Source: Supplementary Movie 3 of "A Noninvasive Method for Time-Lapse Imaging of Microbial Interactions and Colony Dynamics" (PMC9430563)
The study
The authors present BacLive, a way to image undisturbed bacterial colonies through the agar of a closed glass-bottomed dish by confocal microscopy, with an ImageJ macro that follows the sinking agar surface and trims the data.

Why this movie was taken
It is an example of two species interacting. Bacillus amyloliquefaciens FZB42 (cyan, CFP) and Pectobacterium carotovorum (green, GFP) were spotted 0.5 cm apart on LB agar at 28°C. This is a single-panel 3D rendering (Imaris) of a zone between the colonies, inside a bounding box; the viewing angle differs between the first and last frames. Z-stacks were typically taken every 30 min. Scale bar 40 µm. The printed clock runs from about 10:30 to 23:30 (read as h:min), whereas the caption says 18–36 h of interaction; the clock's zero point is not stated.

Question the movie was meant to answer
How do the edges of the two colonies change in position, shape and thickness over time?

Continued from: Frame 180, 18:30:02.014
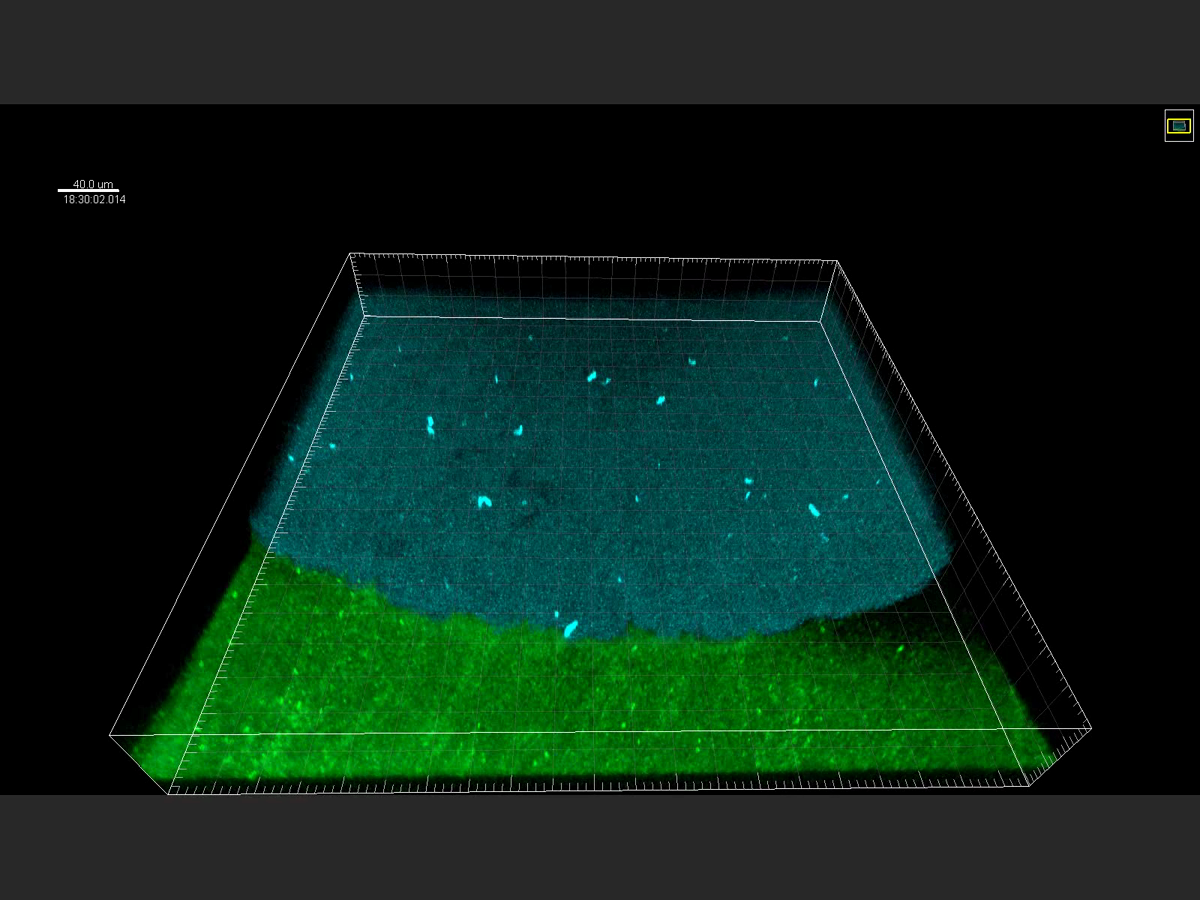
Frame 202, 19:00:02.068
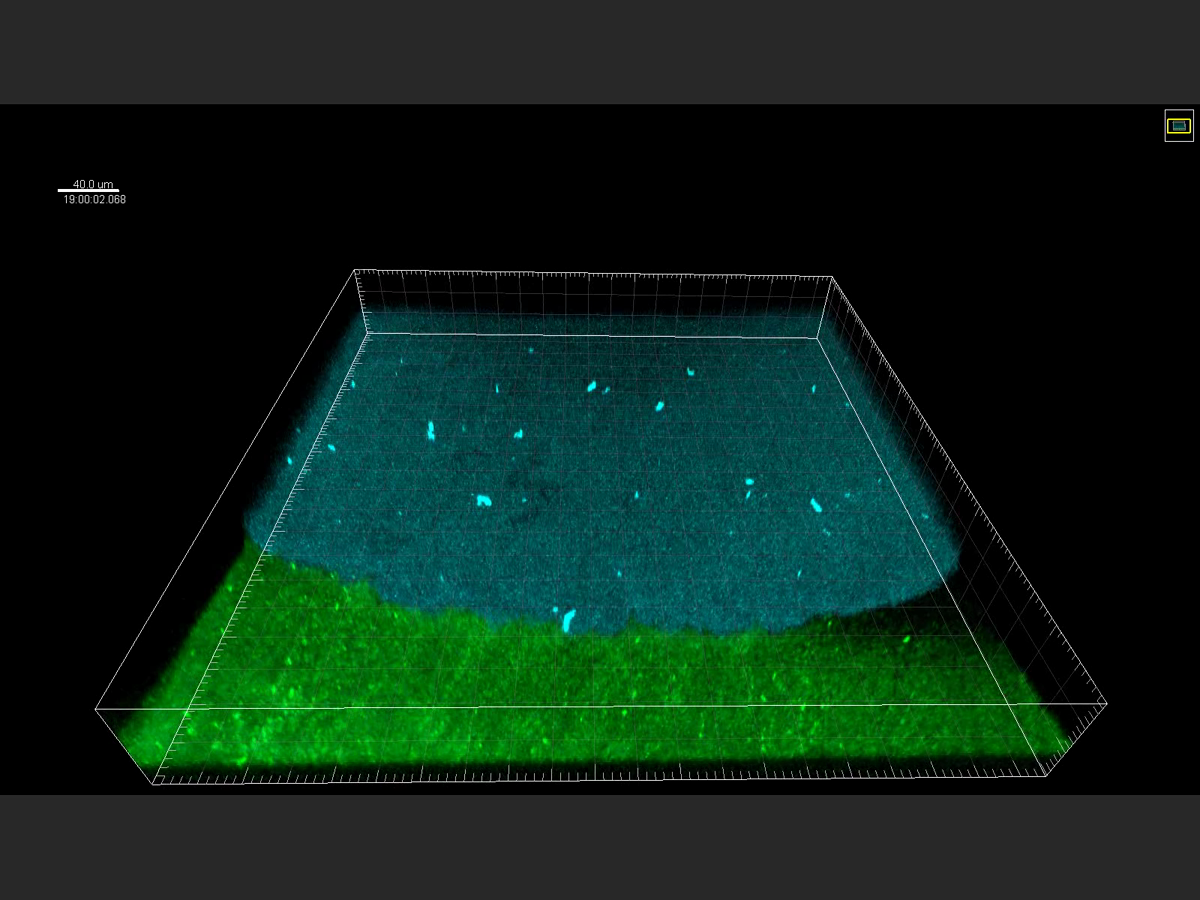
The Bacillus rim keeps expanding at the pace of the last half hour: measured against Pectobacterium grains ahead of it that stay put, the tip gains about 4 µm once the lower viewing angle is allowed for. Both flanks edge outward and the open agar wedge narrows slightly, while most deep CFP-bright cells hold their arrangement. Growth near the rim therefore still appears fed, and no clearing precedes it along the scalloped contact.

The CFP-bright tip rod now stands nearly perpendicular to the rim in this tilted view and looks longer and slightly curved. It changes with the new time point and then keeps its form as the view tips. Read as an upright chain it would be about 19 µm tall, close to the length it had when lying flat, whereas other bright cells extend only 6-7 µm in that direction. It has therefore probably finished tipping up, squeezed out of the plane by growing neighbours.

A few more small CFP spots appear toward the open flank, again far from most of the Pectobacterium contact, which continues the reporter or depth turnover seen earlier.

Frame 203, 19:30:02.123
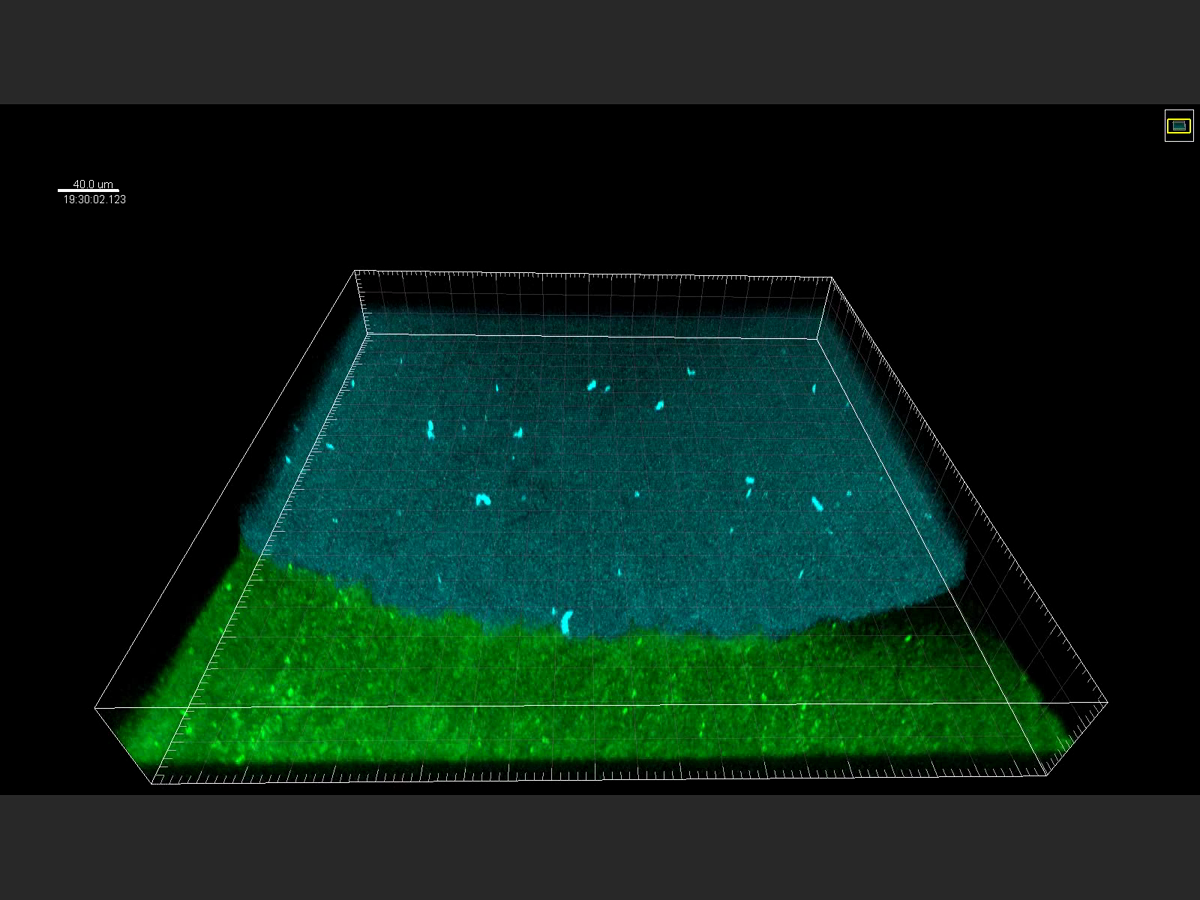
The outer band of the Bacillus colony keeps growing, and because the view is almost unchanged this half hour, the pattern is clearer than before. CFP-bright cells deep in the lobe hold still, those nearer either flank shift slightly outward, and the flanks themselves gain roughly 4-5 µm. Movement that accumulates toward the edge is what division within the outer band would produce. The tip gains perhaps 2-4 µm against Pectobacterium grains ahead of it that stay in place, with no clearing ahead.

The rim notch beyond the tip rod becomes shallower as its Bacillus cells catch up, another sign that lagging sectors are temporary. The rod itself stops changing: it still reads as an upright chain about 19 µm tall, now a smoother arc, and it is carried forward a little with its neighbours.

One stationary bright deep cell or short chain now looks arched. Away from the front, local crowding or a change in depth explains this better than pressure from Pectobacterium.

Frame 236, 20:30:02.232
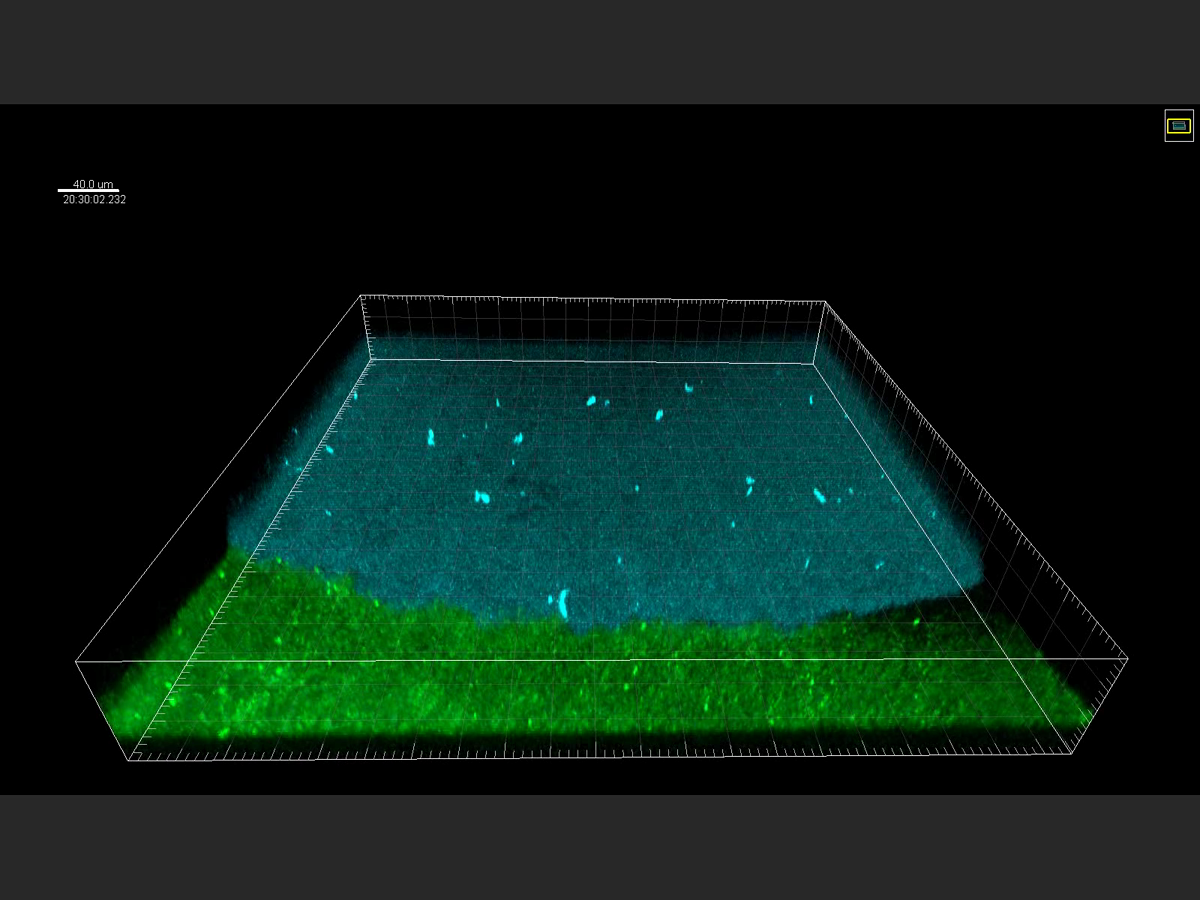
The Bacillus rim still advances but is slowing gently: its tip gains roughly 7-8 µm in the hour, against about 9 µm around 17:00-18:00 and 11 µm at first. Bacillus narrows the open wedge against a Pectobacterium grain that stays put, and no clearing precedes it, while grains it touches on the closed flank move with it. Longer contact, local crowding or nutrient depletion could each slow the rim, so this is not yet evidence of inhibition by Pectobacterium.

Heights read where the colonies meet the side of the imaged volume now differ along Bacillus. On the closed flank it carries a raised lip about 33-35 µm tall against roughly 28 µm behind it, as if growth blocked by Pectobacterium piles cells upward. Pectobacterium well behind its fringe has sunk further, to about 35 µm.

The CFP-bright tip rod only appears to grow longer: as the view tips, an upright chain of constant height, about 20 µm, looks taller. It does look slimmer, and the rim gains a few micrometres on it, so it is dropping slightly behind the leading edge. A slender CFP-bright cell behind the closed-flank contact vanishes in the first half hour, and a faint spot appears near the open flank.

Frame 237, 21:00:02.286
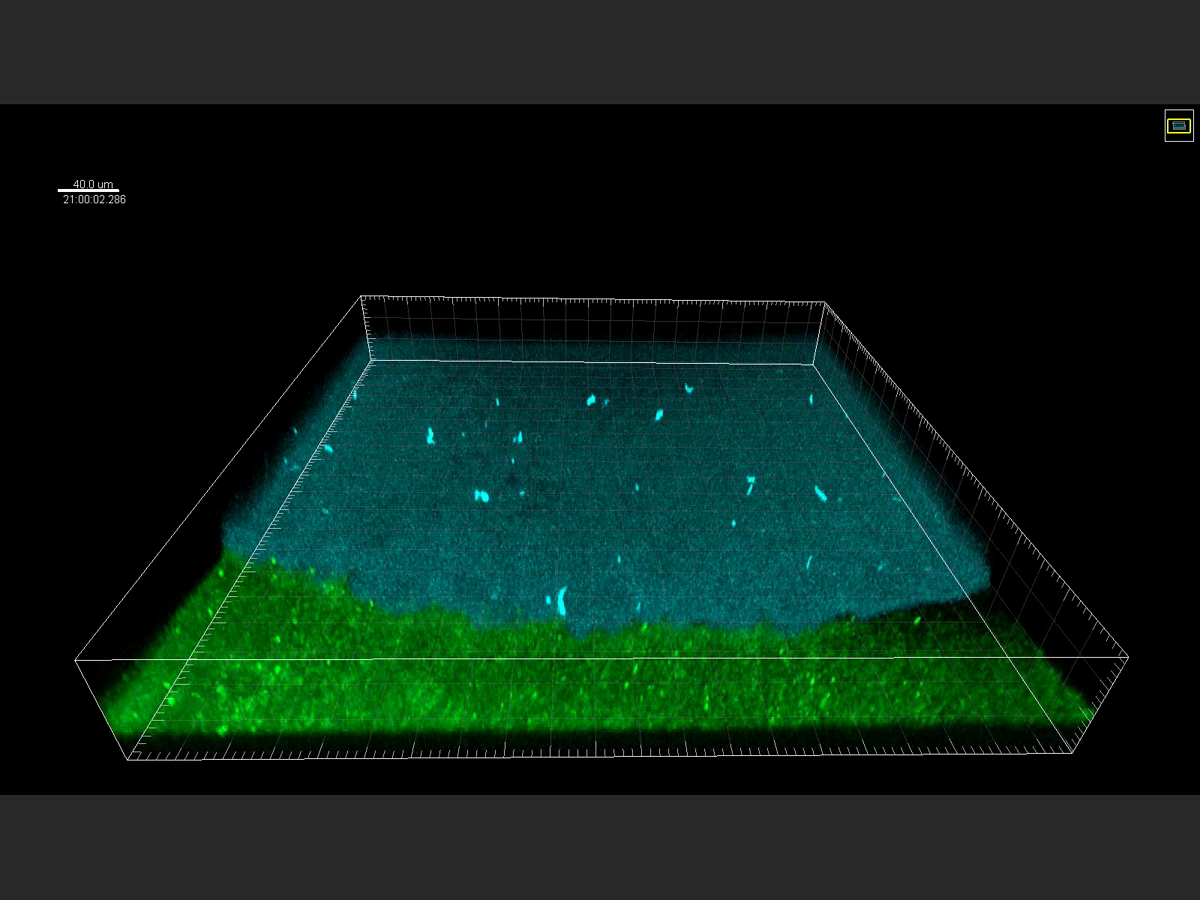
The outer band of Bacillus keeps expanding while its CFP-bright tip rod stays behind. With the view almost unchanged, the flanks gain roughly 3-5 µm and the lobe beside the rod perhaps 3-4 µm, in keeping with the gentle slowing seen over the last hours. The rod itself barely moves and keeps its arc and height, leaving it deeper behind the edge. Neighbours are therefore advancing past it, probably by growing around or beneath it.

On the closed flank, several Pectobacterium grains right at the contact shift a few micrometres sideways with the scallops, while grains farther inside their colony move much less. Bacillus is dragging or displacing the nearest cells without bulldozing the colony. Lysis beneath the front remains possible. The isolated grain in the open wedge, not yet touched, stays put, with no clearing around it.

Two small CFP spots near the open flank disappear, continuing the reporter or depth turnover.

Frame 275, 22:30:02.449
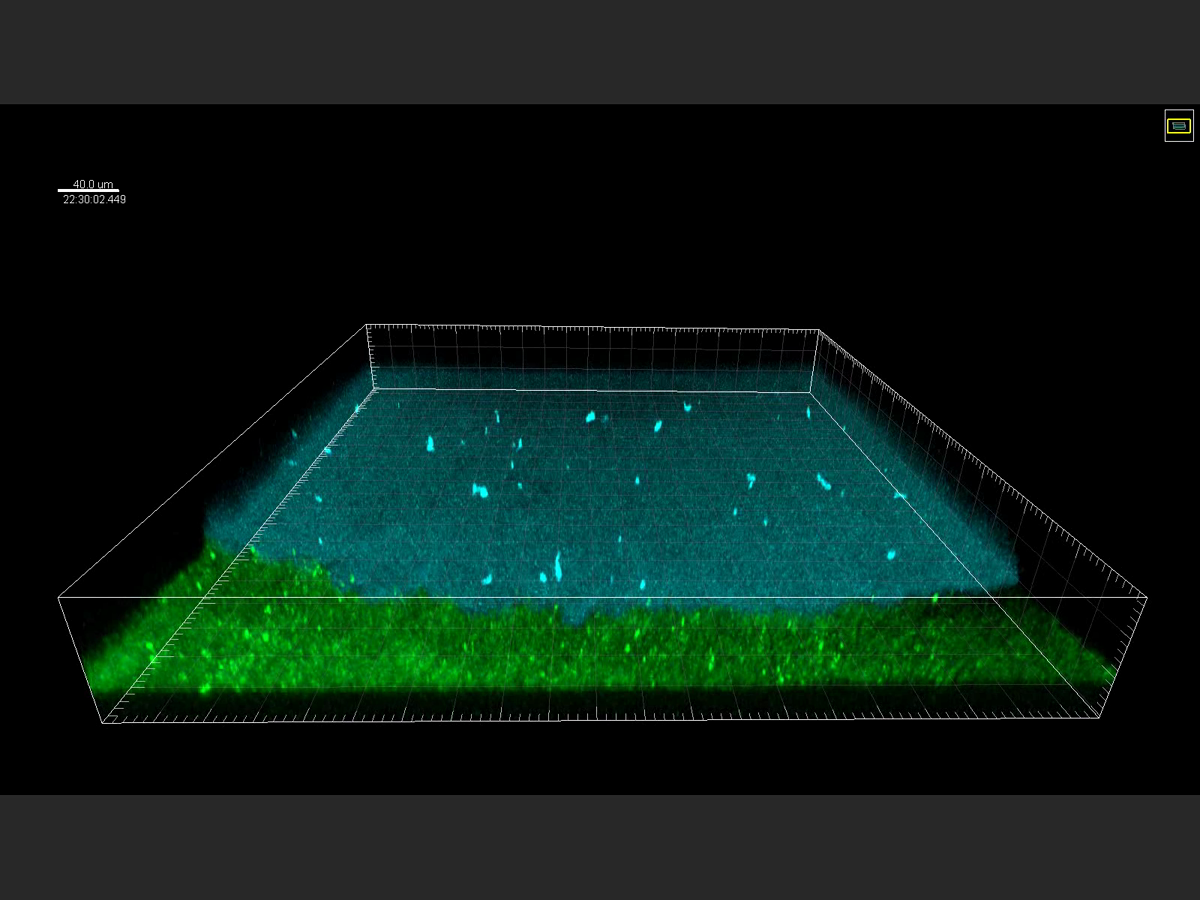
The outer band of Bacillus keeps expanding at about 6 µm per hour, past its lagging CFP-marked rod, which now appears clearly deeper behind the scalloped edge. Because the upright rod sits partly high in the colony, the lower view exaggerates this gap; a single-plane companion movie puts it at only about 10 µm. The rod's height has begun to fall, from about 20 to 17 µm by the last half hour. On the open flank, Bacillus reaches the once-isolated Pectobacterium grain, which had stayed put until then and now starts to shift forward. The wedge is almost closed, partly through the viewing angle, and the grain still fluoresces with no clearing before contact.

Several CFP-bright spots appear or strengthen in the outer band, both behind the contact and toward the open flank, while a slender cell between them vanishes. Most deep bright cells keep their arrangement. Cells may be shifting in depth as the band grows, or accumulating CFP if their division slows. Because the spots also appear toward the open flank, a response restricted to Pectobacterium contact is less likely.

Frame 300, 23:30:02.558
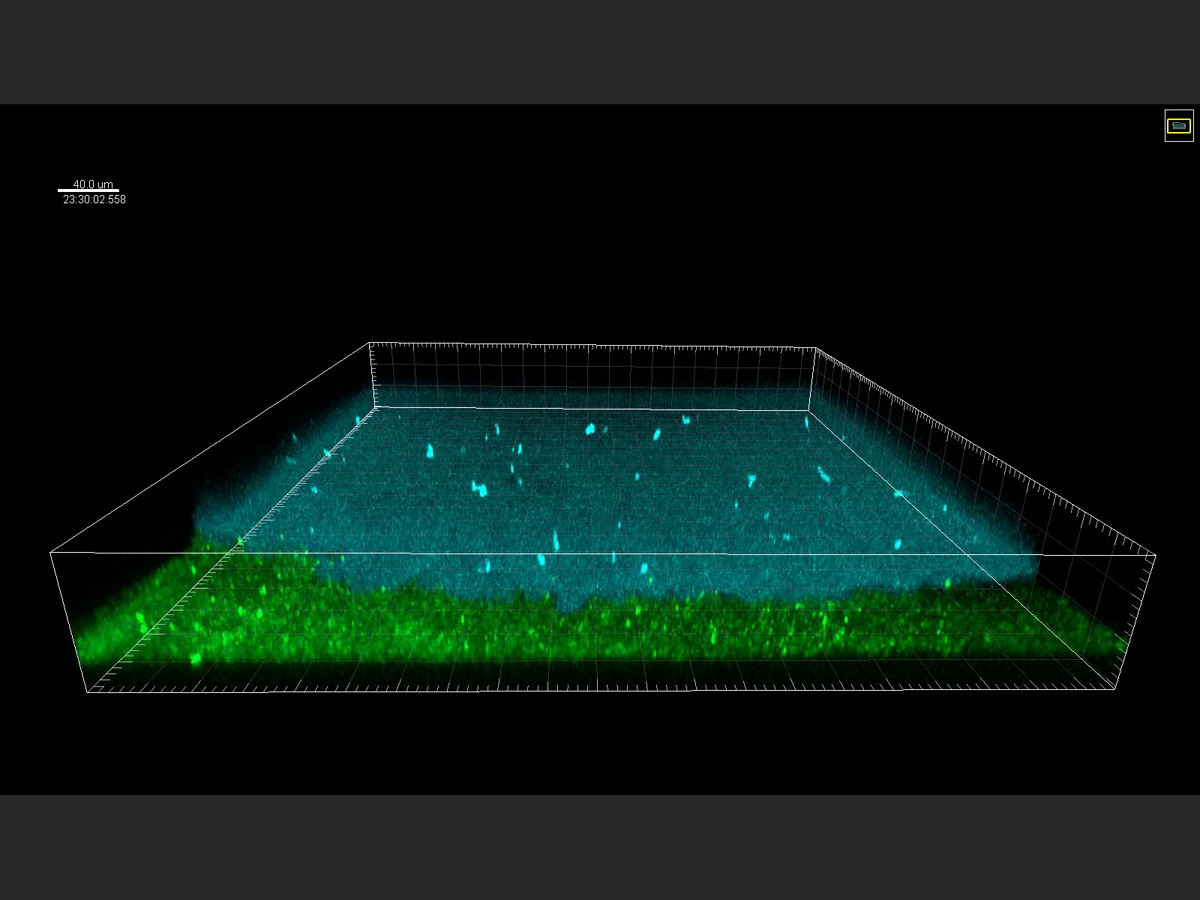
The outer band of Bacillus is still expanding at the end of the movie, so long contact with Pectobacterium has not stopped it. After allowing for the lower view, the tip gains roughly 6 µm in the hour, about half its starting pace, and both flanks move outward. Most deep CFP-bright cells keep their arrangement, so growth is still concentrated near the rim.

The Pectobacterium grain that Bacillus reached on the open flank is carried several micrometres outward with that edge, as is a grain at the closed flank. This confirms displacement of contact cells, although lysis or overriding elsewhere remains possible. Pectobacterium still fluoresces right up to the contact, with no cleared zone.

Heights read at the side of the imaged volume show Bacillus with a raised lip of about 35 µm at the closed flank against about 27 µm behind it, but no such lip on the open flank. Pectobacterium well behind its fringe is now only about 25 µm thick. Axial blur makes absolute values uncertain, but it should not create the difference between flanks.

The CFP-marked rod behind the tip shrinks from about 17 to 10 µm tall and fades in two half-hour steps, more than the turning view explains; lying down, a shift in depth or CFP loss could contribute. A small protrusion of Bacillus beyond it stands out, so the front is still advancing unevenly.

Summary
A dense Bacillus colony expanded into the margin of a Pectobacterium colony that did not advance, driven mainly by an outer band about 60-80 µm wide. At 10:30 its smooth, CFP-marked lobe just met a thin, grainy Pectobacterium fringe. CFP-bright cells deep in the lobe then mostly held their places while those nearer the rim moved outward, as expected when division near the edge pushes the front. The tip gained roughly 115 µm over the 13 h of clock time, slowing from about 11 µm per hour at first to about 9 by 17:00 and 6 at the end. By 12:00-14:00 the contact edge had become scalloped. A bright chain at the tip lengthened from about 8 to 18 µm by 15:00, tipped upright between about 17:00 and 19:00, fell slightly behind the rim and shrank after 22:00. From about 16:00, Pectobacterium grains that had been still were carried along as soon as Bacillus touched them, one by about 30 µm. Pectobacterium fluoresced up to the contact throughout, so no cleared zone supported killing at a distance, although its GFP dimmed by about 40% and its deeper part thinned.

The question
The movie answers this for position and shape, and partly for thickness. Position is clearest: comparing 10:30, 16:00 and 23:30, the Bacillus edge advances into the Pectobacterium margin, whose untouched fringe neither advances nor retreats. The Bacillus rim changes from smooth at 10:30 to scalloped along the contact by 14:00, with an uneven protrusion at 23:30, while it stays smooth over open agar. Thickness can be read only where the colonies meet the sides of the imaged volume. There, Bacillus stays near 25-30 µm but builds a lip of about 35 µm at the contact from about 18:30, with none on the open flank. Pectobacterium about 150 µm behind its fringe thins from at least 60 to about 25 µm on the closed-flank side. A companion volume rendering of the same hours also shows Pectobacterium flattening and a ridge of it rising along the contact. Axial blur, and the choice of what counts as the surface, make absolute heights approximate.

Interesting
First, Pectobacterium cells at the contact are pushed, not merely covered. I am confident of this for the grains that can be followed. GFP also disappears within about 15 µm behind the Bacillus edge in a companion single-plane movie, so intact cells do not seem to remain beneath it at that depth; lysis or displacement to another depth could explain the rest. A dead-cell dye would help.

Second, the contact edge scallops and rises while the open edge stays smooth and level. Uneven mechanical resistance, or local growth inhibition, could cause this. Fronts meeting heat-killed Pectobacterium or inert beads would test mechanics alone. The tip chain that stood up fits compression: in E. coli colonies, crowded rods buckle upright and this limits radial expansion (PMC12106844).

Third, Pectobacterium thins and dims without a cleared zone. Spreading, drying, bleaching, starvation or Bacillus antibiotics could contribute; persistent fluorescence does not prove viability. I am fairly sure of the thinning, unsure of its cause. A Pectobacterium colony alone, viability staining and polyketide- or surfactin-deficient Bacillus would distinguish these. A few Bacillus cells also gain or lose CFP far from contact, which may reflect variable expression or movement in depth.

